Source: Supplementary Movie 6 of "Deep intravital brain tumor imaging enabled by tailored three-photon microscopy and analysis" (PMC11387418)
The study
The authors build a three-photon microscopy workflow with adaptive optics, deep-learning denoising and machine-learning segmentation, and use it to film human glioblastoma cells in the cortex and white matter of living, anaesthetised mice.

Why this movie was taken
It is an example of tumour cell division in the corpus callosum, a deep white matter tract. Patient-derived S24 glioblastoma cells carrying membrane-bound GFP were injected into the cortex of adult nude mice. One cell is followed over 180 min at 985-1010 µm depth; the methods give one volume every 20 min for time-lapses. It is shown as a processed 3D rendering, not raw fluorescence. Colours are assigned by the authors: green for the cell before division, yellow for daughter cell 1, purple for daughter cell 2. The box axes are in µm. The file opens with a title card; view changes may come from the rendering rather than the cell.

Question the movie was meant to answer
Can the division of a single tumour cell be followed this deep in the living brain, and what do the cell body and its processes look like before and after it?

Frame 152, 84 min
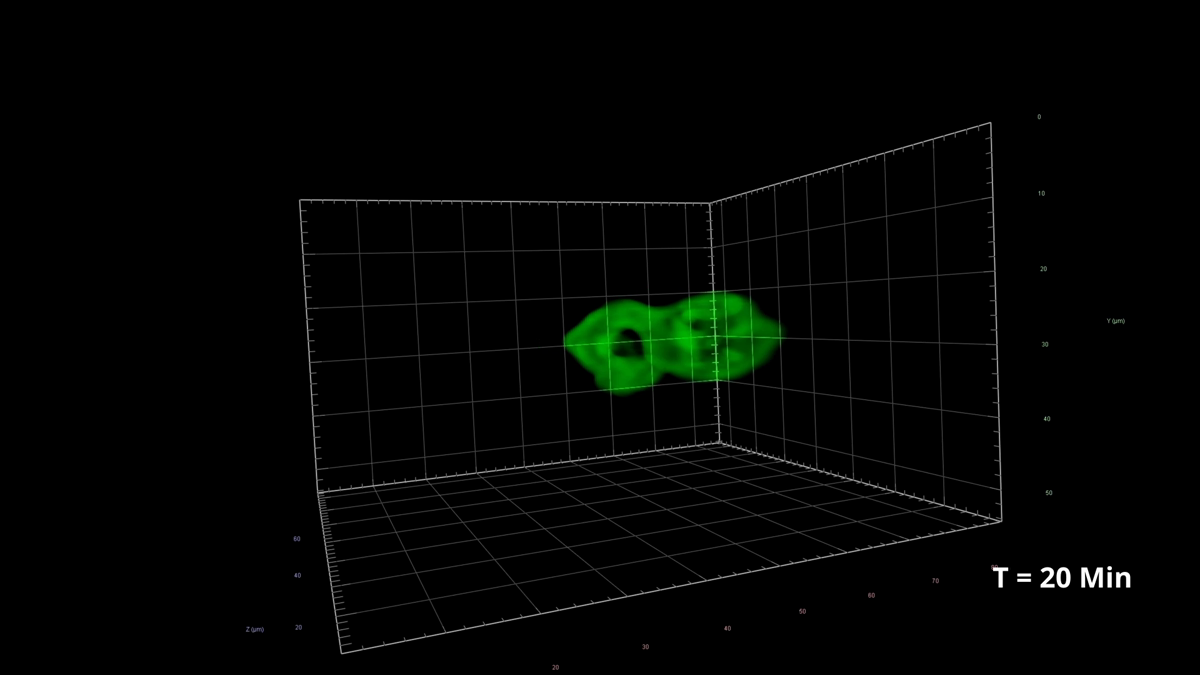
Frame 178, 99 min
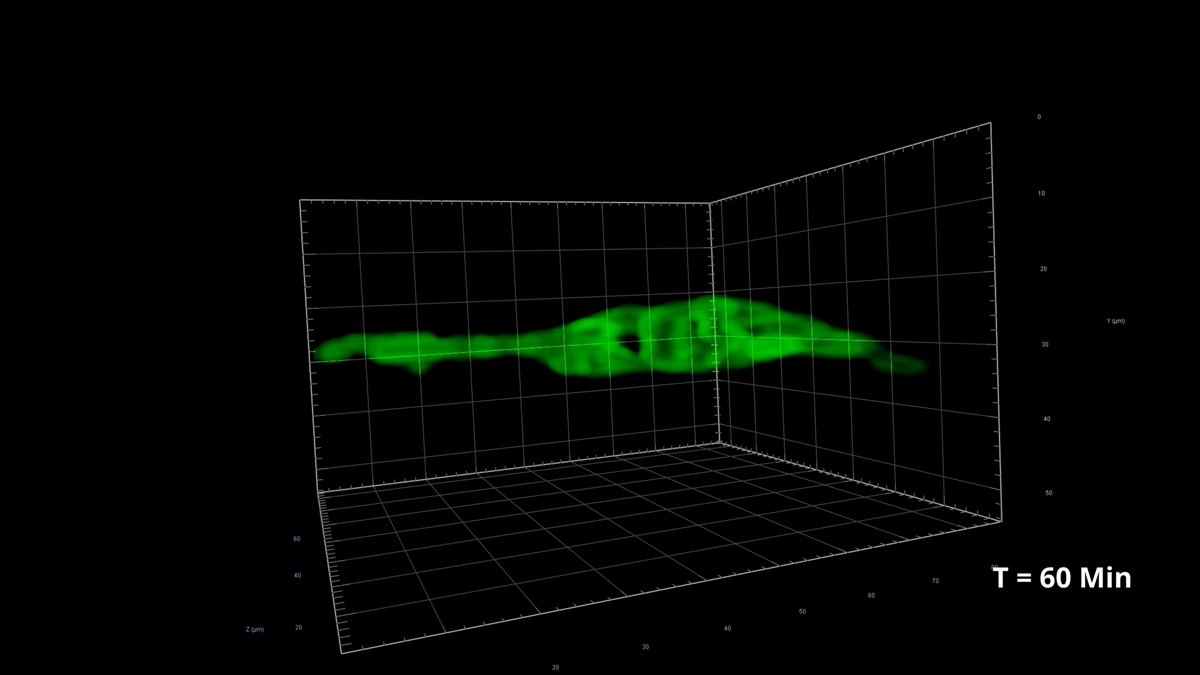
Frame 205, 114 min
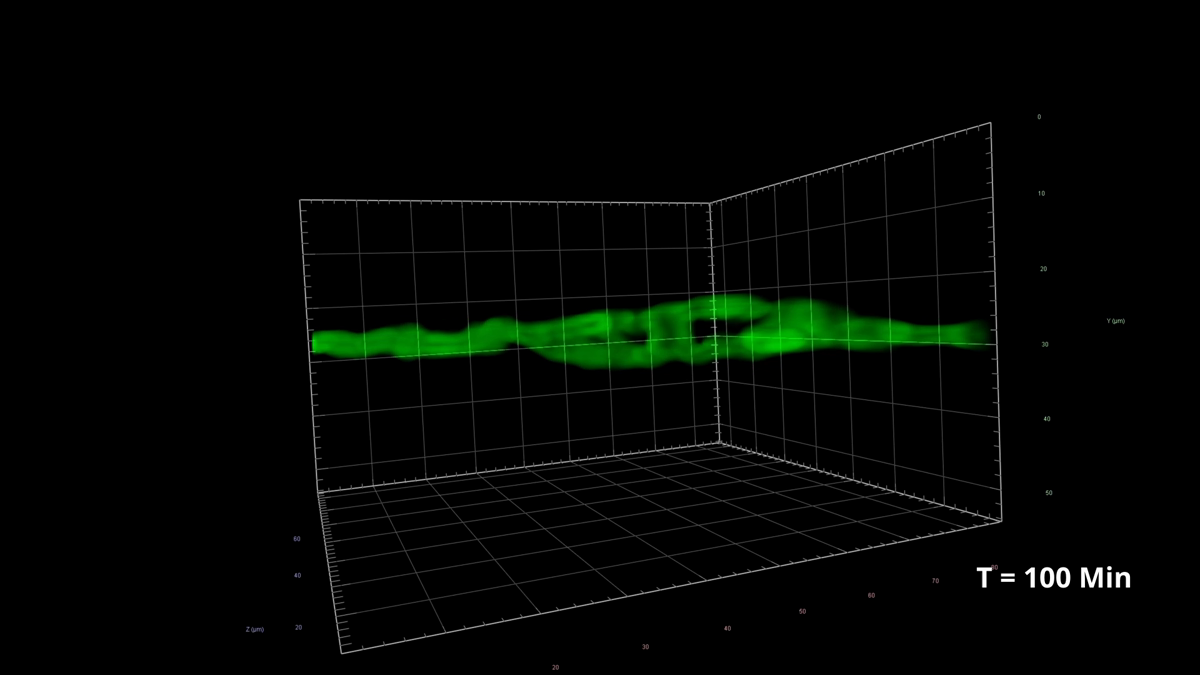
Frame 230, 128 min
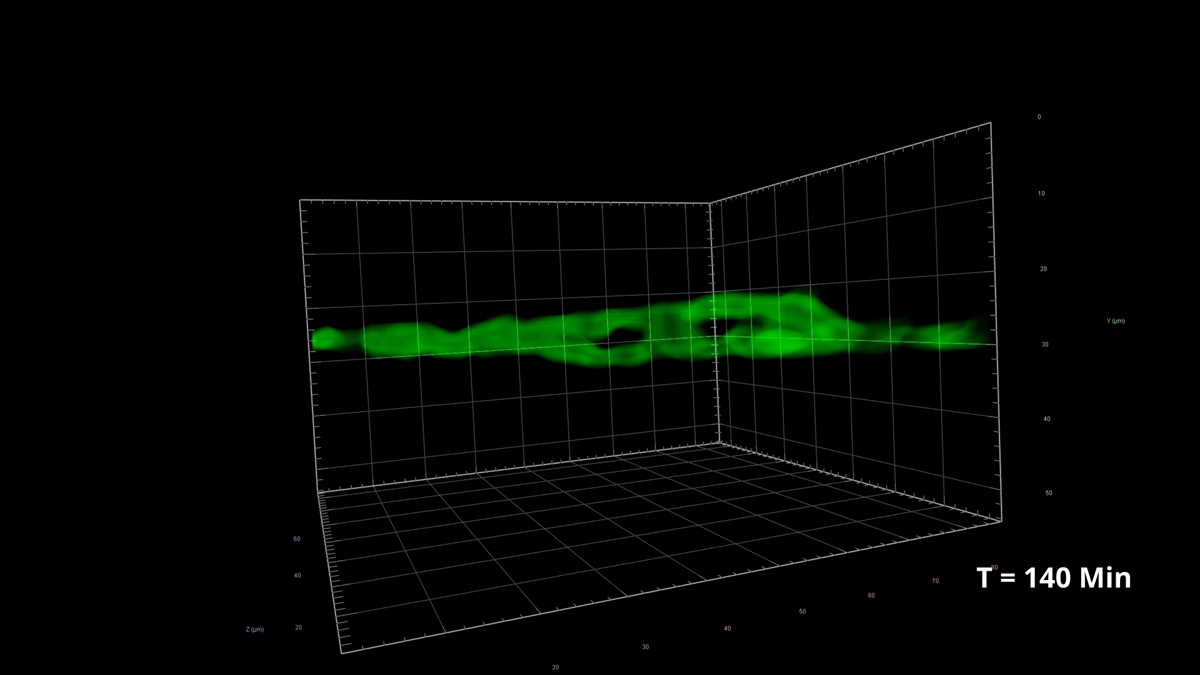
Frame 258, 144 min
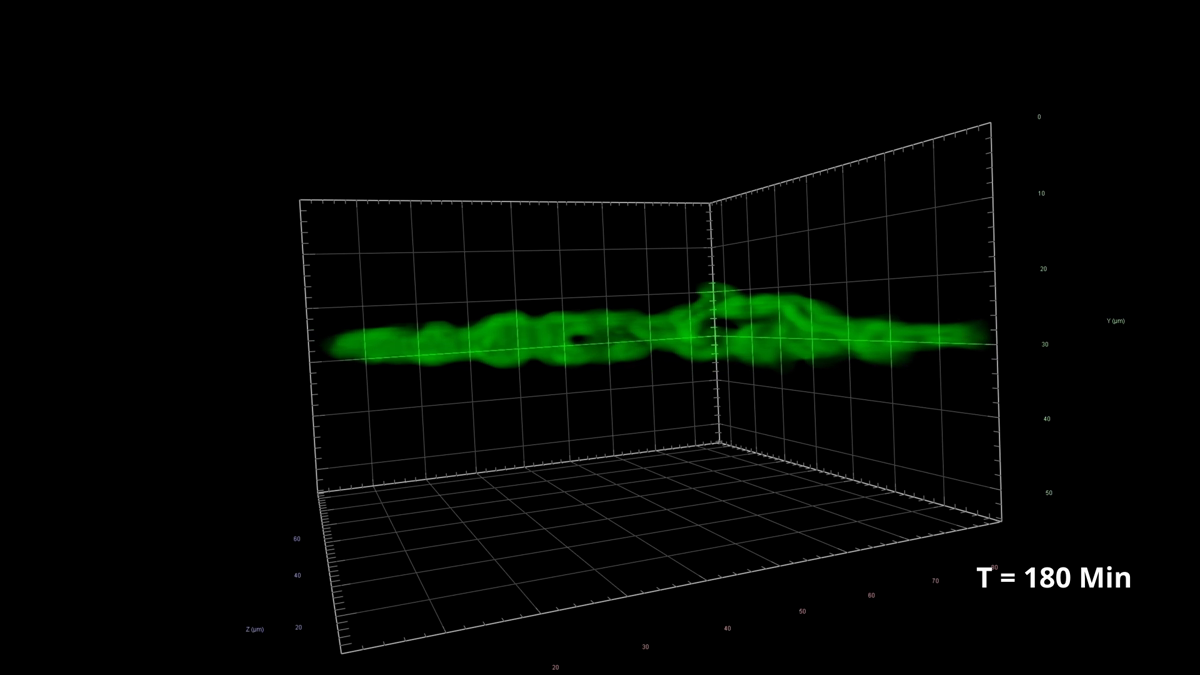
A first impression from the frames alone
One daughter's nucleus-like gap stays put for about 140 min, then shifts away from the contact in the last interval. Seen: relative to the fixed box corner, the gap in the future daughter 1 stays within a few µm from 20 to 160 min on the movie's clock, while the processes lengthen greatly. At 180 min the only clear gap in this half lies roughly 7-9 µm farther from the sister (my estimate, scaled from the ~15 µm soma). The gap in daughter 2 does not move outward comparably. Established: many migrating neural and glioma cells first extend a leading process and later move the nucleus into it in a jump. Inference: daughter 1 may be starting its first nuclear translocation away from its sister, which would also explain why the waist returns now and why its distal half thickens. The earlier notes describe the waist and thickening but not this shift. The gap could instead be a new space between membrane folds, with the old one filled in.

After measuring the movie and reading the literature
Daughter nucleus probably did not jump away
After one brain tumour cell divides, a see-through hole in one daughter appears about 7 µm farther from its sister in the last picture, but the paper's flat projection of the same cell still shows the nucleus-like dark area beside the sister, so the hole is a poor marker of the nucleus here.

Do glioblastoma daughters in the corpus callosum pull their nuclei apart soon after division? The first reader suspected so, because a nucleus-like gap in daughter 1 seemed fixed and then sat farther from its sister at 180 min. This is one cell, one interval and one final volume, and no nuclear label or raw stack is available to test it directly.

The jump of the clear hole is real in the pixels: 621-637 px in the six earlier volumes where it is visible, 578 px at 180 min, about 7 µm. The interpretation is another matter. In membrane-GFP cells a nucleus is a shadow (Fig. 2g legend), and a fully clear hole shows only where no membrane lies along an oblique line of sight. The whole dim zone moves less: its midpoint by 12-26 px and its weighted centroid by 21-34 px, depending on settings. Artificial shifts up to 55 px are recovered exactly, so a full nuclear jump should have been seen.

The strongest evidence is Fig. 7d, the same cell projected straight down. Read by eye, to about 1 µm, the centre of daughter 1's dark area lies about 7, 9, 10 and 7.5 µm from the bright contact at 120, 140, 160 and 180 min. It is not farther from its sister at the end. Placed in movie coordinates, the new hole falls inside the outer end of that dark area, and the authors' surface has a second opening between it and the contact.

Several results go against a pure masking account. The old gap is largely filled at 180 min, 0.83 of the cell median against 0.33-0.61 before. Painting a strand over the 160 min gap moves the hole only to 592-609 px and leaves no fully clear hole. The figure and movie also disagree on the dim zone's outer edge at 160 min, by 54 px. Some change in membrane shape, or a nuclear move of 1.5-4 µm, is therefore still open.

I judge that the hole is a misleading marker at about 70%, an unrelated membrane fold at 15%, true nuclear translocation at 10%, and drift alone at 5%. Two other divisions in Supplementary Fig. 9b stop 40-80 min after division and cannot test a late shift. Saltatory nuclear translocation is well known in neurons (PMC7080992), and the source paper shows translocation in a non-dividing glioma cell (Fig. 6c). Nothing new is established here; a nuclear reporter followed beyond 180 min would decide it.

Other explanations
1. First nuclear translocation of D1 away from its sister (about 10%). For: hole and dim-zone centroid move outward, old gap largely fills, waist width falls from 50 to 36 px. Against: dark area in Fig. 7d stays beside the contact (1 of 1 final projection).
2. An unrelated new space between membrane folds, nucleus hidden (about 15%). For: small hole, essentially no clear pixels there at 160 min, masking control falls short. Against: mapped to the projection it falls at about 37 µm, inside the dark oval of 35-46 µm.
3. Drift or rotation of the cell (about 5% as sole cause, may contribute 1-3 µm). For: waist and contact readings move left by about 2-3 µm. Against: too small for 7 µm. 
4. Camera or box change: rejected; the box lines are unchanged between late frames.

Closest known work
PMC11387418 (source, opened): nearest; same cell in projection, plus translocation of invading cells; does not measure nuclei of newborn daughters. PMC7080992 (opened, passages): saltatory nuclear translocation into a leading process in neurons; proposed mechanism, but no glioma and no division. PMC6375955 (opened, passages): intravital glioblastoma with nuclear H2B-Dendra2; migration tracks, no daughter analysis in the returned passages. PMC5293275 (search result only): model of nuclear deformation in glioma invasion. Left as new: nothing established; 8 searches of titles and abstracts found no measurement of first nuclear moves of sister glioma cells.

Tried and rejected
Constant dim-zone-to-waist spacing (55 and 51.5 px) as proof of no movement: dropped, because the waist minimum is unstable earlier. Masking alone as full explanation: dropped, since the painted strand gives 592-609 px, not 578. Agreement of figure and movie at both times: dropped for 160 min, where the outer edge disagrees by 54 px or more. Overall brightness change: cell median 101 at 160 min, 113 at 180 min, about 12%, not enough to fill the gap from 0.55 to 0.83 of the median, which is already normalised. D2 dim-zone runs at 20-80 min: fragmented, not used. Figure pixels were not available to scripts.

